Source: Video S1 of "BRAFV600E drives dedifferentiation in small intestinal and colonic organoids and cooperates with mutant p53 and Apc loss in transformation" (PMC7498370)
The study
The authors grow organoids from the small intestine (SI) and colon of mice carrying conditional Braf V600E and/or mutant Trp53 R172H alleles. 4-hydroxy-tamoxifen activates a Villin-driven Cre recombinase, which switches the mutant alleles on in the epithelial cells. They compare how organoids from the two tissues respond to each mutation, alone or combined.

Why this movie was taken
It is part of the basic description of SI organoids after induction; a companion movie covers colon. Three side-by-side panels, labelled left to right: SI Control, SI V600E (BRAF V600E alone) and SI V600E p53mut (BRAF V600E plus p53 R172H). The exact genotype or treatment of the control is not stated. Images are transmitted light, greyscale, with no fluorescent marker, from organoids cultured in Matrigel. One frame every 4 h, covering days 1-6 after induction; the printed clock starts at 0 h and reads 100 h in the last usable frame. Scale bars 250 µm.

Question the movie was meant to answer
How do the size, shape and integrity of SI organoids change over time after induction, and do the three conditions differ?

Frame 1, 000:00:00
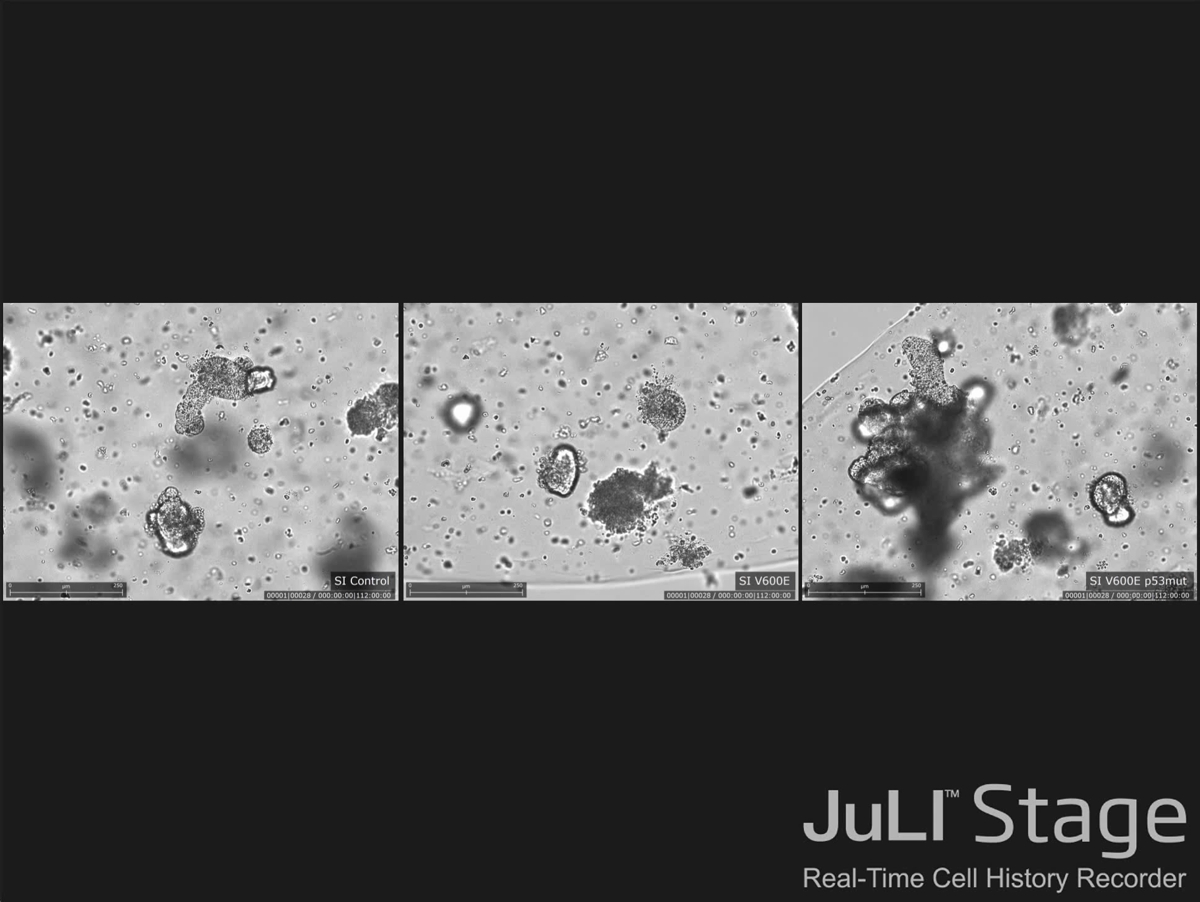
Each organoid is a closed, single-layered intestinal epithelium, with apical surfaces facing a lumen and basal surfaces against Matrigel. In normal SI organoids, Lgr5+ stem cells beside Paneth cells occupy crypt-like buds. Wnt and Notch signals keep them dividing, while their progeny differentiate in the villus-like regions and are shed into the lumen, so size and shape reflect the balance of proliferation, differentiation, fluid secretion and cell loss. BRAF V600E drives MEK-ERK signalling without upstream RAS input, which could boost proliferation or, if excessive, cause stem-cell loss or death; a strongly induced BRAF V600E transgene makes mouse intestinal organoids disintegrate within 1-2 days (PMC6606648). Mutant p53 R172H may weaken the checkpoints that restrain such stress. The movie tests which outcome dominates.

At the clock's zero, about a day after induction, all three cultures are mixed. Some small organoids keep a smooth epithelial outline, consistent with a sealed sheet. Others are dense, ragged clumps, perhaps dead cells or fragments left from passaging. The control includes a branched organoid with a granular body and one bright, sharply rimmed bud; the double mutant includes a large multilobed mass, probably an already budded organoid or several clustered together. Because this mass predates the recording and mutant protein may only recently have accumulated, its size cannot be credited to genotype; each organoid must be judged against its own start.

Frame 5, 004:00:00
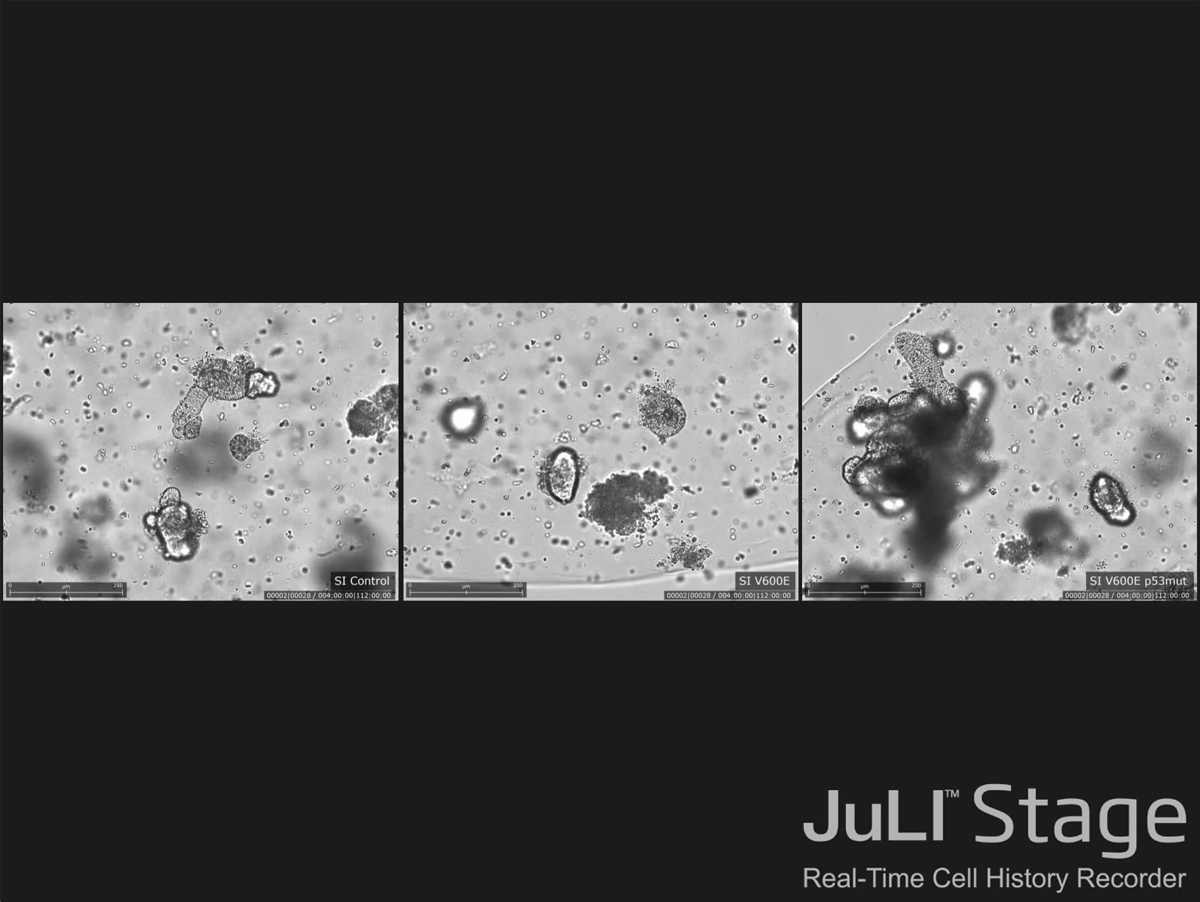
The control organoids are remodelling within four hours. In the lower one, the small bud at the top swells, and a low bulge already present on its flank rounds up around a bright lumen. Such buds could become crypts, but without Lgr5 or Paneth markers that remains a guess. Four hours is shorter than a typical intestinal cell cycle, so fluid secretion into the lumen, actomyosin-driven bending and cell rearrangement probably contribute more than division. Nearby, a small round control organoid becomes teardrop-shaped with loose cells or debris at one side, consistent with shedding or a local breach.

Both mutant cultures also hold rounded, active epithelia. The oval V600E organoid lengthens around a clearer lumen and its clear-lumened neighbour grows. In the double-mutant mass, bright lobes extend outward and the granular but smooth-sided finger advances slightly toward a bright line that is probably the edge of the Matrigel dome. The small two-lobed double mutant straightens into an elongated oval with one bright end, perhaps because lumen pressure has opened its fold, although rotation could look similar. The dense clumps barely change, but this is too short to call them dead. No genotype-specific effect is evident yet.

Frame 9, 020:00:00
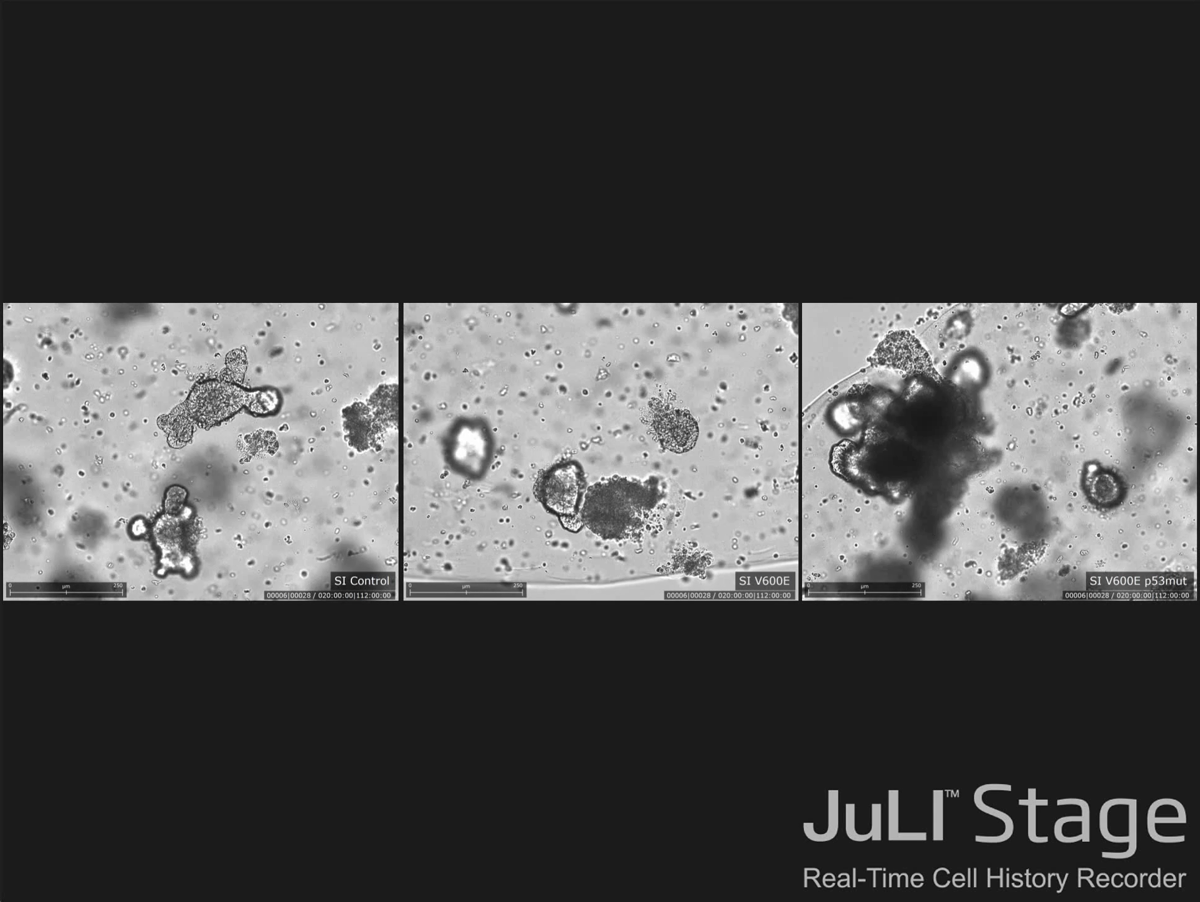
The control epithelium is sorting into a central body and separate buds. In the lower organoid, the top and side bulges seen at 4 h persist and now sit on narrowed necks, which favours true crypt-like budding over passing fluid swelling. Over 16 h, division can contribute alongside apical constriction and local differences in tension. In the upper control organoid, the bright end bud rounds up on a neck, a small bump on the body grows into a finger, and the body outline sharpens, so this is living, branching epithelium. The teardrop-shaped one breaks into loose clumps, probably by cell death.

BRAF V600E organoids still grow: the clear-lumened one reaches about twice its starting projected area, and the oval one widens and produces a lower bud.

The double-mutant mass also grows, by about a fifth in outline, and a left lobe inflates. Its smooth-sided granular finger reaches the probable Matrigel edge by 8 h and protrudes past it at 12-16 h. By 20 h it has slumped into a ragged heap straddling that edge. Loss of gel support may therefore have ruptured or killed it, rather than a genotype-driven failure of cohesion. The small oval becomes shorter around a denser centre, with a tiny bright bud and loose cells at its rim by 20 h. Growth and loss coexist, without a clear genotype effect.

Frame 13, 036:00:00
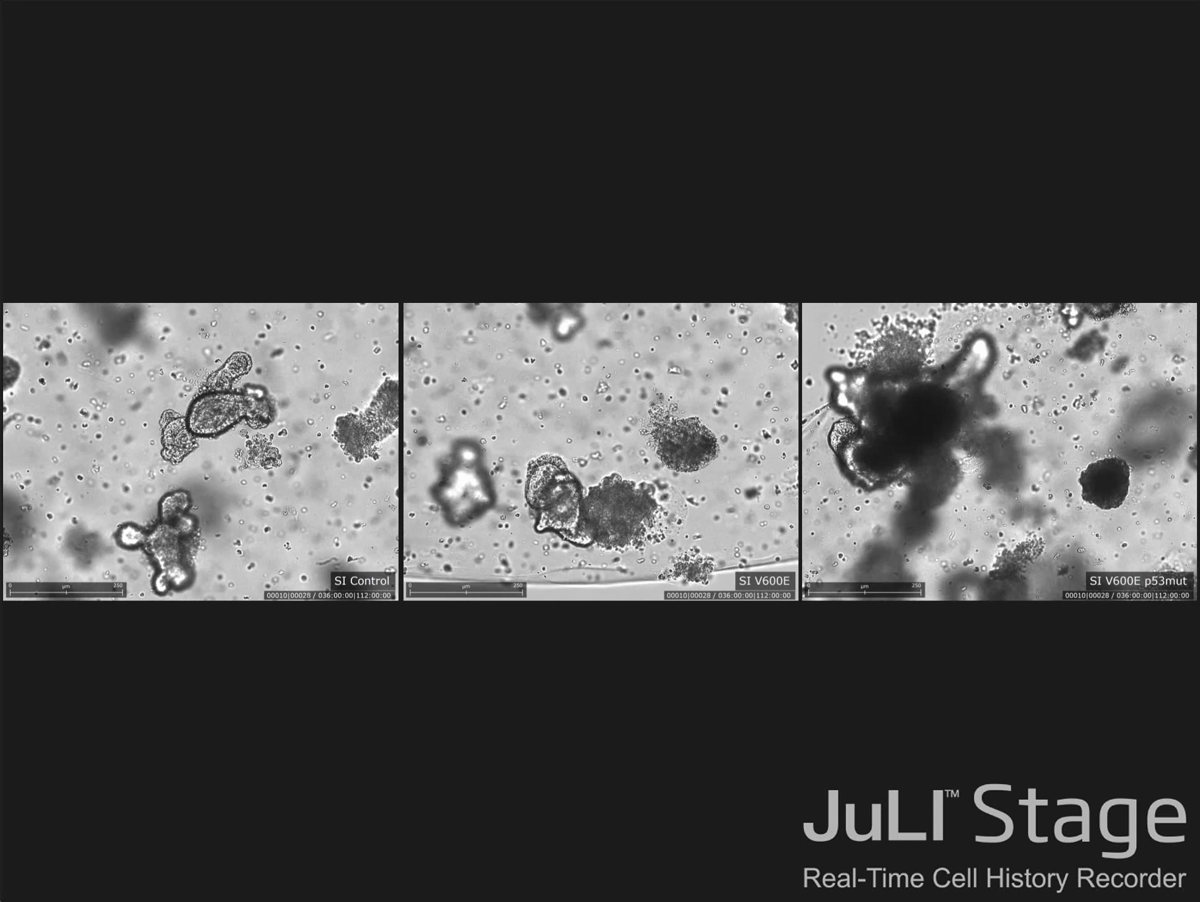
BRAF V600E epithelium now folds as well as expands. The clear-lumened organoid, already slightly angular by 20-24 h, puts out a first bud by about 32 h, which by 36 h sits on a neck with its own bright lumen beside several short bulges. Its oval neighbour adds an upper lobe and spreads a foot beneath the adjacent granular clump. Activated ERK has therefore not stopped morphogenesis, though whether the buds contain stem cells is unknown. The control continues budding: the lower organoid's buds lengthen, and the upper one's finger extends as its body gains a smooth rim.

In the double mutant, the small organoid darkens from about 24 h, loses its rim and lumen between 28 and 32 h, and becomes an opaque, rough ball with a few loose cells. It does not visibly shrink, so lumen filling and barrier failure with cell death are both possible. The slumped finger releases rounded cells beyond the probable gel edge, while a nearby clear lobe elongates. A granular BRAF V600E organoid changes in a similar way: from about 24 h it loses its smooth rim and inner lumen outline, turns opaque and enlarges by roughly 60%. Opaque conversion is thus not unique to the double mutant, and mutant p53 does not prevent it.

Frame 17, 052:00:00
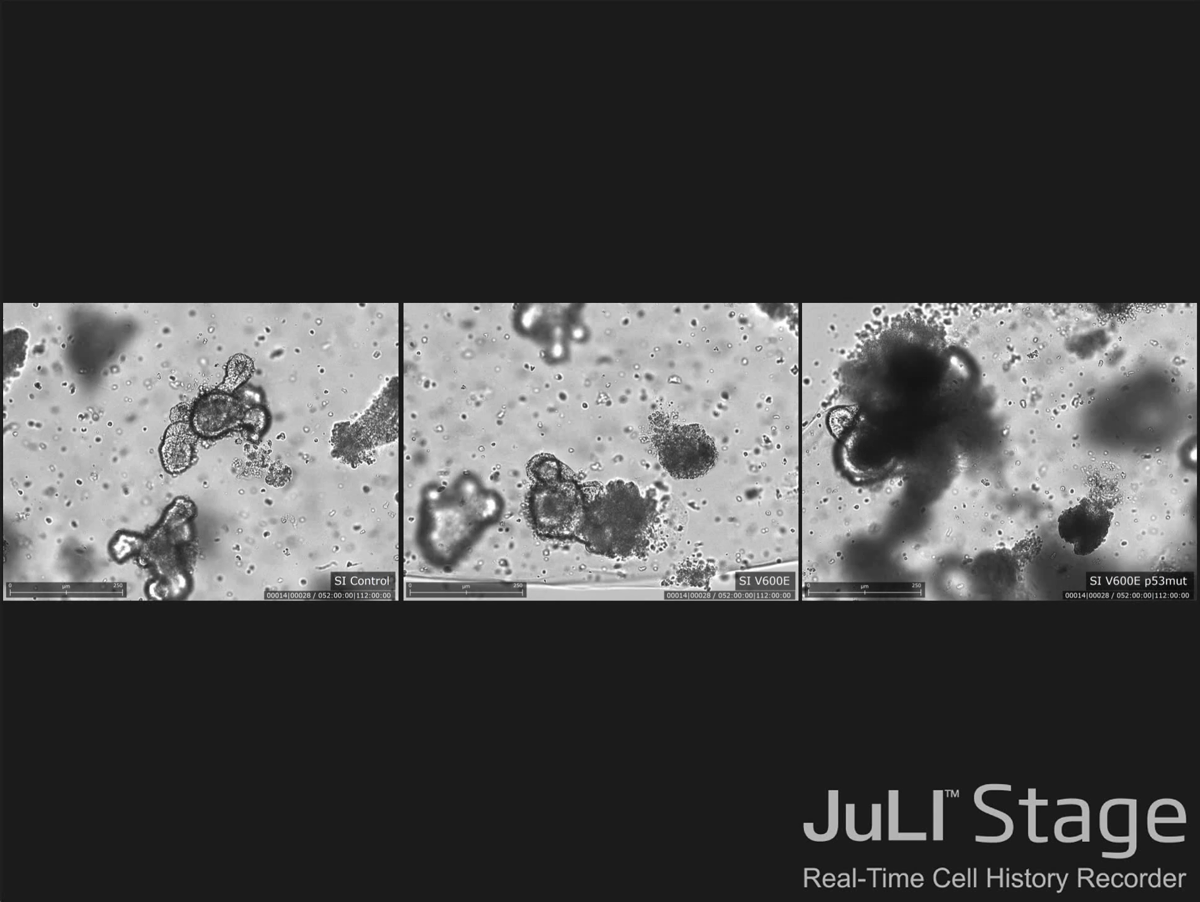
The double mutant's large mass is losing its bright lobes without its overall outline shrinking. Its long finger, extending at 36 h, shortens steadily to a stub by 52 h. The upper-left lobe, which bulges over the probable Matrigel edge, loses its bright lumen by about 48 h as opaque material and loose cells spread there. Lumen drainage, contraction, packing with shed cells and lost gel support could all contribute, and tilting of this thick mass may exaggerate the shortening. The left lobes keep sharp rims, so some epithelium apparently remains sealed. The ball that turned opaque around 32 h leaves a growing plume of loose cells from 40 h and becomes notched, strengthening the case for death. A blurred neighbour at another depth enlarges, possibly through growth.

In contrast, the clear-lumened BRAF V600E organoid expands and buds together: its projected area rises by about 40%, and three round knobs with their own bright lumens stand on the sac from 44 h. Another V600E organoid entering at the field edge also carries several buds. The angular neighbour's upper lobe tightens into a small, round bud.

Control epithelium stays budded: the upper organoid's lower-left lobe inflates into a smooth oval while its finger becomes shorter and rounder, so bud shape can reverse without collapse.

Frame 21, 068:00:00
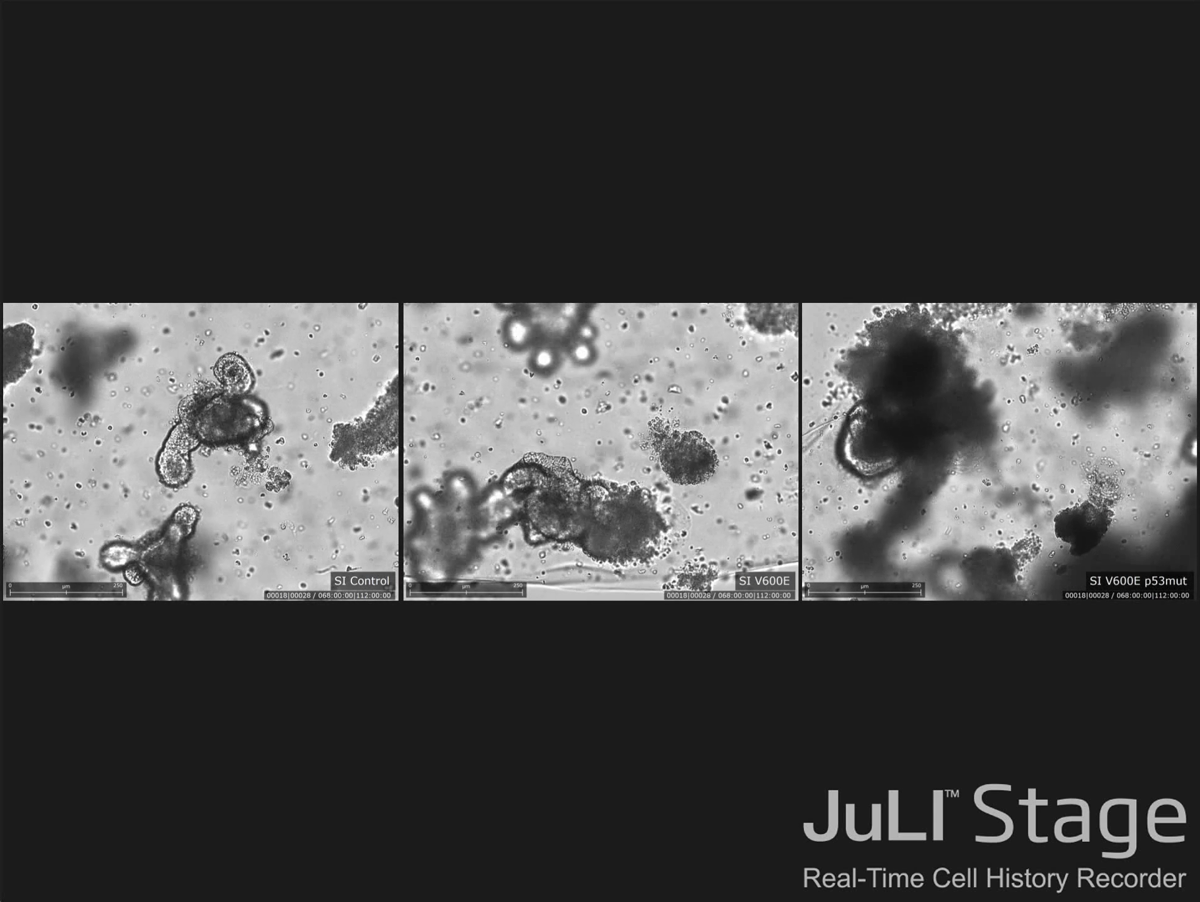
BRAF V600E epithelium adds and enlarges buds. The clear-lumened organoid, already a sac with three knobs at 52 h, balloons the knob nearest its neighbour into a round lobe by 60 h, adds smaller ones, and appears to touch that neighbour by 68 h as its body darkens. The organoid at the field edge becomes a rosette of round buds. Local proliferation and bending probably drive this, while shed cells and defocus could both darken the bodies. The angular neighbour keeps its bud, which brightens and grows from a knob at 52 h into a broad lobe at 68 h. A thin, granular wall with a continuous outline also spreads along its upper side, apparently epithelium remodelling into new folds rather than loose cells escaping.

Control buds remain distinct. The upper organoid's lower-left lobe narrows behind a rounded tip, and its body and bud centres darken, consistent with shed cells filling the lumen.

The double mutant keeps losing bright lobes: the right stub's clear lumen narrows and disappears by 64 h. However, the two left lobes become one smooth-rimmed bulge by 68 h, perhaps by unfolding or fusion, so some epithelium apparently remains sealed. The opaque ball barely changes.

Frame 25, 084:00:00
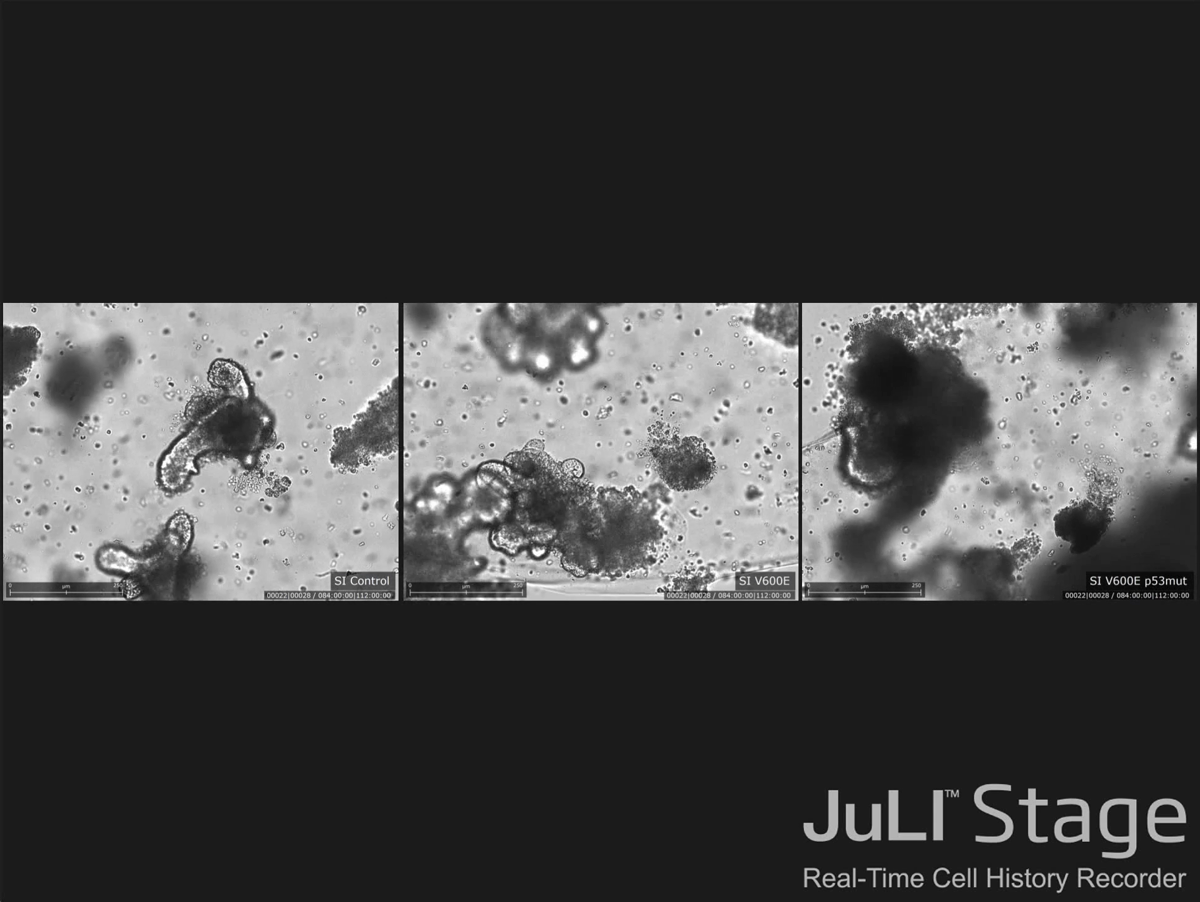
BRAF V600E epithelium keeps forming buds. The rosette broadens while its round buds stay distinct, although their bases widen, consistent with continued proliferation and fluid filling; its depth may be changing too. In the clear-lumened organoid, the lobe facing its angular neighbour enlarges until the two overlap, so fusion cannot be told from stacking in depth. The angular organoid becomes multilobed: the granular wall along its upper side raises round, thin-rimmed buds from about 72 h, and scalloped lobes form on its opposite side by 80-84 h. These grow out of continuous epithelium, so budding explains them better than dying tissue resealing, while shed cells probably darken the centre. A low dome also emerges where this organoid meets the granular clump.

The control also remodels: the upper organoid's lower-left lobe loses its neck and joins the body as one broad finger, while the top bud lengthens and curves. Relaxed tension at the neck or lumen pressure could do this; the rim stays smooth as the centre darkens.

In the double mutant, the surviving left bulge narrows, and its upper end frays into granular cells from about 76 h, exactly where it meets the probable Matrigel edge. Local breach or loss of gel support could explain this. The opaque ball shows no recovery. A blurred dark shape spreading into the field nearby could be growth or drift.

